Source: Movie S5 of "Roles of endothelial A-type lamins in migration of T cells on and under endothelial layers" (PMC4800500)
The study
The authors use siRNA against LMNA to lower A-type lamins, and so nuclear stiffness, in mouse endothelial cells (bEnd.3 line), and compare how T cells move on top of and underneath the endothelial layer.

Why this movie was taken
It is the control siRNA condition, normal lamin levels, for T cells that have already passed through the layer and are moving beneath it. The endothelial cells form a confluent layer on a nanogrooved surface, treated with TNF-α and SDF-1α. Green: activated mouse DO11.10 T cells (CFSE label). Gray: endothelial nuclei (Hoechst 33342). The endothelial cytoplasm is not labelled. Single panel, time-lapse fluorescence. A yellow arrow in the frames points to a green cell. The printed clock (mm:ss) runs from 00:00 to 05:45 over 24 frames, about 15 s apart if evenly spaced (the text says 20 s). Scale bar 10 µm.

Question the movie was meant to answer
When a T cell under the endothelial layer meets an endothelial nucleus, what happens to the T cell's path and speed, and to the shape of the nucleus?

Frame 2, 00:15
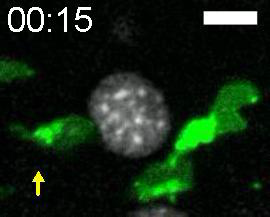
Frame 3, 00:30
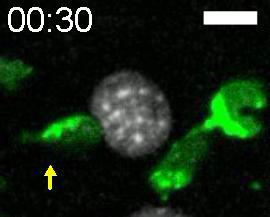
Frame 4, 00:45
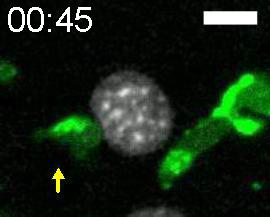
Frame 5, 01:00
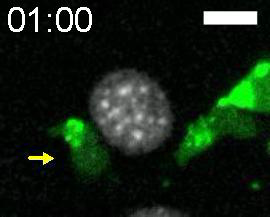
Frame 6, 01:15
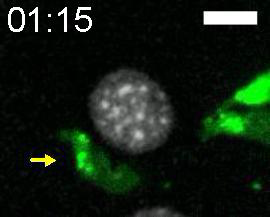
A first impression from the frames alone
Successive T cells fork or divide around the same unlabelled spot, suggesting a hidden fixed obstacle or sticky site. Seen: the brightest T cell has a cleft between two lobes at 00:15, then its bright rear opens into a V around a dark cleft (00:30-00:45). At 02:15 the first tracked T cell, a different cell, splits its rear into a very similar V. By eye its apex and arm tips lie within about 1-2 µm of the earlier V, with a dark notch in nearly the same place. A dark slit separates neighbouring T cells close to that spot at 01:15-01:30 and again at 04:45-05:30. The brightest cell's tether end and broken-off bead also lodge beside it (01:30-02:00). The notes treat these as separate cell-intrinsic events: forking, rear release and shedding. Inference: T cells are probably meeting one fixed feature under the endothelium, such as a focal adhesion cluster, a matrix patch or a groove defect, that excludes bodies and snags rears. This would be a non-nuclear obstacle that steers T cells at micrometre scale. Weak points: at 04:30 a bright knob reaches or partly covers the spot, one arm at 02:15 may be the old bead with membrane attached, and gaps between neighbouring cells can arise without an obstacle.

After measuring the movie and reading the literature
T cells may split around one hidden spot
Under a blood-vessel cell layer, several T cells notch, fork or part within about a micrometre of one invisible spot; this is only marginally more than chance would give in one movie, but fits the small endothelial anchors that the same laboratory later showed to block the same T cells.

The tests that matter most are weak or missing. Nothing in the movie labels endothelial adhesions, so the cause cannot be tested. Whether the shared position beats chance was tested by shifting whole episodes: 11 of 14 frames cluster against 6-8 expected, with p from 0.002 to 0.18 depending on grouping and range. The only other labelled movie of T cells under the layer shows no re-use: its clear V is two cells touching, and the detector also finds clusters there of 10-11 of 34 frames that were not traced.

What is seen is still specific. The field does not drift. A notch lies within 1.1 µm of one place, 23 µm from the nucleus centre, in 10 of 14 frames, from about three partly independent episodes. The brightest T cell reaches it, grows a lobe on each side, then loses the lower lobe and passes above. Its follower passes below, leaving a gap there. The tracked cell has a notch there at 02:15. Later cells from the opposite side part there. The gap does not follow the middle of the cell group.

Other measurements go against a simple obstacle. Only the left end of the slit is fixed. Dim cell signal covers the spot in frames 5 and 22. Frames 5, 18, 22 and 24 miss it. The V shapes match only to about 2 µm, and an alignment score was not best at zero shift. The reader's 15 µm distance is wrong, and the sticky-site idea is unsupported.

I put a fixed local obstacle at about 0.6, chance gaps between neighbours at about 0.3, and cell-intrinsic forking at 0.1. Its being a focal adhesion is inference, mainly from elsewhere.

The source paper does not mention it. Figure 8A prints the 00:30 frame with the cleft but analyses only nuclei; Figures 4 and 7 show one cell by DIC/IRM and trajectories, with no shared site; the full text names no other obstacle under the layer. Two years later the same laboratory, with the same endothelial line and T cells, showed focal adhesions are barriers that mostly survive, set shared pathways, and give different T cells similar shapes at similar places. Neutrophils also deform around them. So the principle is published. What would be left is one T-cell front splitting at an unidentified spot on a grooved surface; interference reflection imaging of the same field would decide it.

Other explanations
1. Ordinary gaps between neighbours in a corridor two cells wide, coinciding by chance (about 0.3): fits frames 6-7 and 19-23 and the weak p values; does not explain the one-cell cleft in frames 2-4 or why the gap does not follow the group midpoint. 2. Cell-intrinsic front splitting or rear opening (about 0.1 as sole cause): the shared position would be chance; the upper arm in frame 10 may carry old debris. 3. Within the obstacle reading, a groove defect, junction seam or matrix deposit instead of a focal adhesion (about 0.3 of that reading): not separable here. 4. Imaging artefact (under 0.03): no drift in the static fragment, no dark line through the nucleus at those rows.

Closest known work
Nearest: PMC5810271 (opened; Lee, Song, Kim, Doh 2018, same lab). Same: bEnd.3 layer, DO11.10 T cells, TNF-α and SDF-1α; focal adhesions are barriers, 9 of 50 detached, shared pathways, 'different T cells under similar locations exhibited similar morphologies'. Differs: plain glass, obstacles imaged by IRM. PMC8167051 (opened; Arts 2021): neutrophils deform round paxillin-marked adhesions under endothelium; other cell type. PMC10150694 and PMC7265309 (abstracts only): obstacle-split fronts in neutrophil-like cells; retraction of losing protrusions in dendritic cells. Left as new, if real: one front split and lobe loss at an unidentified spot on a nanogrooved surface.

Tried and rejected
A long fixed line along the grooves: the right part of the gap moves from y=97 to 117. A strictly forbidden spot: partly covered in frames 5 and 22. Cluster count as proof: similar counts arise elsewhere. p values of 0.0003-0.002: affected by a bead. The first cleft-tip trace: preset window. A repeat in S6: two touching cells.

